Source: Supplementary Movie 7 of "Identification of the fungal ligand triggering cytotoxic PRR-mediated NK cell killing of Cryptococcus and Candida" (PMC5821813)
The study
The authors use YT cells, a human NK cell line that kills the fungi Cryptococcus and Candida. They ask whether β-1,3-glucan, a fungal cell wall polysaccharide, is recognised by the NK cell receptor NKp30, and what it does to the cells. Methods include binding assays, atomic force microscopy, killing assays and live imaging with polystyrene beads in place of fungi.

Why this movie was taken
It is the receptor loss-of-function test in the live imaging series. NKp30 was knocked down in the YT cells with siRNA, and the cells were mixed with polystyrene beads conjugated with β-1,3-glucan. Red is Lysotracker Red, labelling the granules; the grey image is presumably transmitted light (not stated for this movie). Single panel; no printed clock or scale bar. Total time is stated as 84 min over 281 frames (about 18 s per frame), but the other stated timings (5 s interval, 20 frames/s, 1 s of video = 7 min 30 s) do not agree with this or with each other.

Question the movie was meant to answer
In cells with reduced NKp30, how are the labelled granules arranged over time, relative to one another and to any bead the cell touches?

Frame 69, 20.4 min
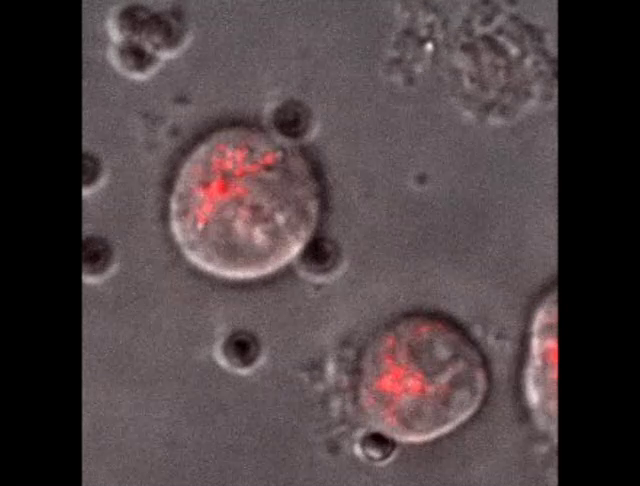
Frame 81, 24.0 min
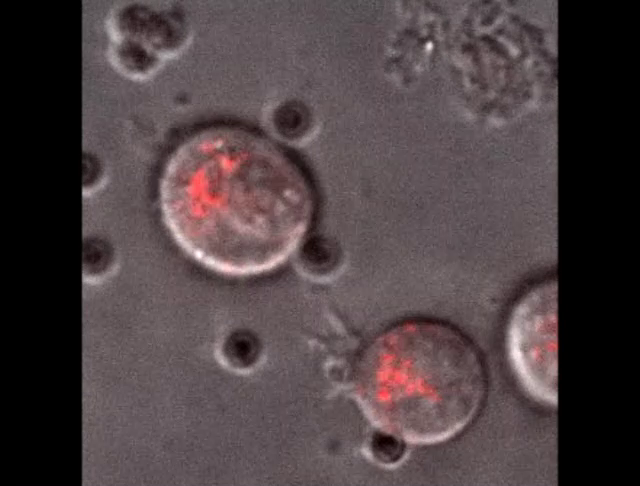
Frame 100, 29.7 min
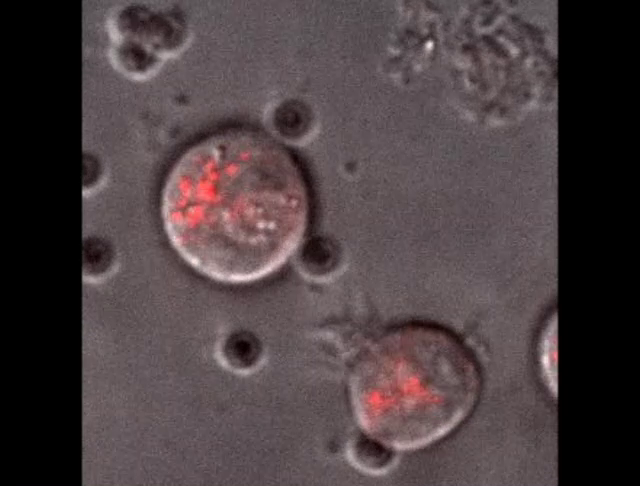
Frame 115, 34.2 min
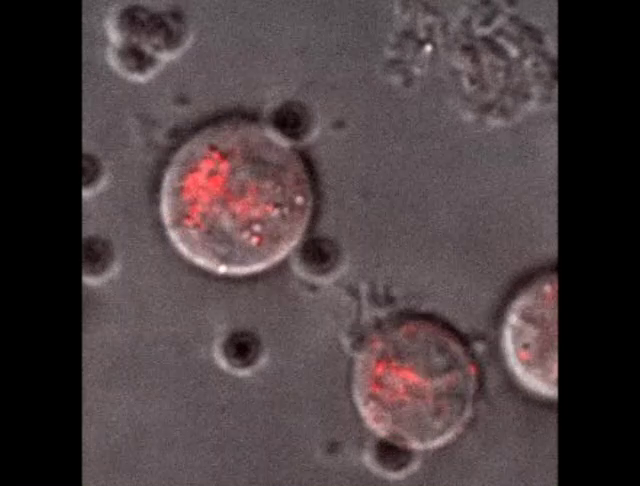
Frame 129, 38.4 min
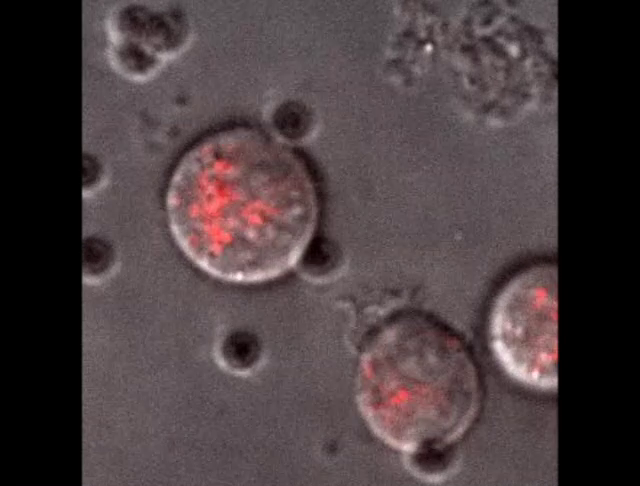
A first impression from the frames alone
The attached bead travels round the cell to the side away from the protrusion, then stops. The bead starts at the protrusion's base, reaches the bottom of the cell by about 36 min and the far flank by about 45 min, then stays near there to the end. The protrusion does not travel round with it, so simple in-plane rotation fits poorly. Transport by cortical actin flow away from a ruffling front, as described for ligand-coated beads on other motile cells, could explain both the journey and the stop. Bead rolling is an alternative.

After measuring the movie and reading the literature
A stuck bead shifts round an immune cell
In one natural killer cell, a sugar-coated bead beside the ruffling front moved about 60 degrees round the edge, mostly in one 15-minute burst that included a moment when it stood clear of the cell; what moved it is untested.

The mechanism proposed for this bead, cortical actin flow, cannot be tested here: there is no actin label, no mark on the bead and no inhibitor. What can be tested is whether the bead really travels, and whether the cell simply turns.

The travel is real, in one bead on one cell. It starts at the base of a ruffling protrusion and gains about 63° over frames 66-155, moving 73.7 px against 2.0 px for a free bead and 3.2 px for a bead beside the larger cell. The cell's own centre hardly moves. In five other movies no bead does this (0 of 5), though their round cells without a lasting front are a weak comparison.

The manner differs from the description. The bead gains only 4° over frames 66-104, then about 58° in 15 minutes. Within that burst it moves outward until a clear gap separates it from an unbroken cell rim at frame 120; one frame later it is back against a pointed edge, further round. It then slows rather than stops, creeping on by about 25°. The protrusion is not fixed: it swings some 75° away from the bead and then back, so part of the growing separation is its own doing, and the bead is opposite it only at times.

Does the cell turn? One margin tuft stays mostly at 24-40° over frames 84-186 while the bead advances by about 60°, which speaks against rigid rotation in the image plane. But the tuft is faint during the fastest part, and might be renewed in place. The interior does turn in the bead's direction, chiefly over frames 22-75, before the burst; three bands gave unequal amounts. A further band advances about 38° alongside the bead during the burst and then falls back. Rotation is therefore unlikely, not excluded.

I favour movement by the cell surface with a loose or tethered step (about 45%). Its top speed, about 20 nm/s on an assumed cell size, is of the order reported for beads carried by actin on fibroblasts. Against steady rearward flow are the long pause, three reversals, the gap, and no clear coupling to the protrusion (r = 0.18). Rolling, or being pushed and re-caught, explains the gap as well or better (25%).

The paper uses this movie only for granule polarisation; the text passages, Figs 4 and 6 and the keyword-searched supplements show no bead path. Rearward bead transport is known on other cells. This is one new case of a known kind. Its most useful point is that the bead stayed beside a cell from a knockdown culture for 84 minutes, although binding was reported as abrogated; this cell's knockdown is unknown.

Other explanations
1. Bead rolling, or pushed and re-caught, on the dish by shape changes and fine processes (about 25%). For: gap and quick re-contact at f120-121; at f120 it looks like the free beads on the dish; its focus changes repeatedly. Against: it keeps a net direction for over an hour and stays beside the cell. Rolling cannot be tested without a mark.
2. Rotation of the cell (about 15%). For: the interior turns in the bead's sense (f22-75); one further band advances about 38° with the bead over f108-143; after f125 the protrusion swings the same way (+66° over f125-156). Against: the tuft stays put, the protrusion swings the other way before f121, and the main interior turn precedes the burst. Tuft and protrusion could be renewed in place on a turning surface; rotation about an axis in the image plane is not excluded.
3. Pulling by contraction of a tether or rear tail (about 10%). For: pointed cell edge and elongation at f121-128. Against: no tether resolved at f118-120. May explain the burst only.
4. Drift, splice or tracking error (under 2%). Against: free bead moves 2.0 px; frame differences show only a small blip near f102-104, a display change near f207 and the red-only f280.

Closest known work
Nearest opened: PMC5299216 (passages read). Poly-lysine beads on the fibroblast lamellipodium move rearward at 46.6 ± 23.3 nm/s, the speed of the actin. Same: bead carried away from an active edge. Differs: adherent flat cell, optical trap, steady motion, actin measured. Left as new here: only the setting (one round NK-line cell, glucan bead, bursts with a visible gap), not a mechanism.
Not opened, only the search openings seen: PMC3765355 (apCAM beads couple to flowing actin); PMC9367451 (actin retrograde flow in the NK response); PMC2518865 (virus moved along actin-rich protrusions); PMC4448150 (cytotoxic T cells contact targets with rearward-flowing actin).
From memory, not tested: rearward movement of beads and capped receptors on leukocytes is a classical finding.

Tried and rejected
Angular cross-correlation of the interior, brightfield and red, lags 1, 3, 5: amounts disagreed, even in sign, so not used. Bead versus protrusion angular velocity: no clear coupling. Tracing interior bands: three gave unequal turns (+142, +62, +72°), so only the sense, not an amount, is claimed; a fourth at f108-160 moved with the bead then fell back, too weak to claim cortical flow or rotation. Tether at f118-120 in enlarged frames: none resolved. Literature searches returned no report of a bead carried round an NK cell in suspension; this is a limited search of openly licensed titles and abstracts.

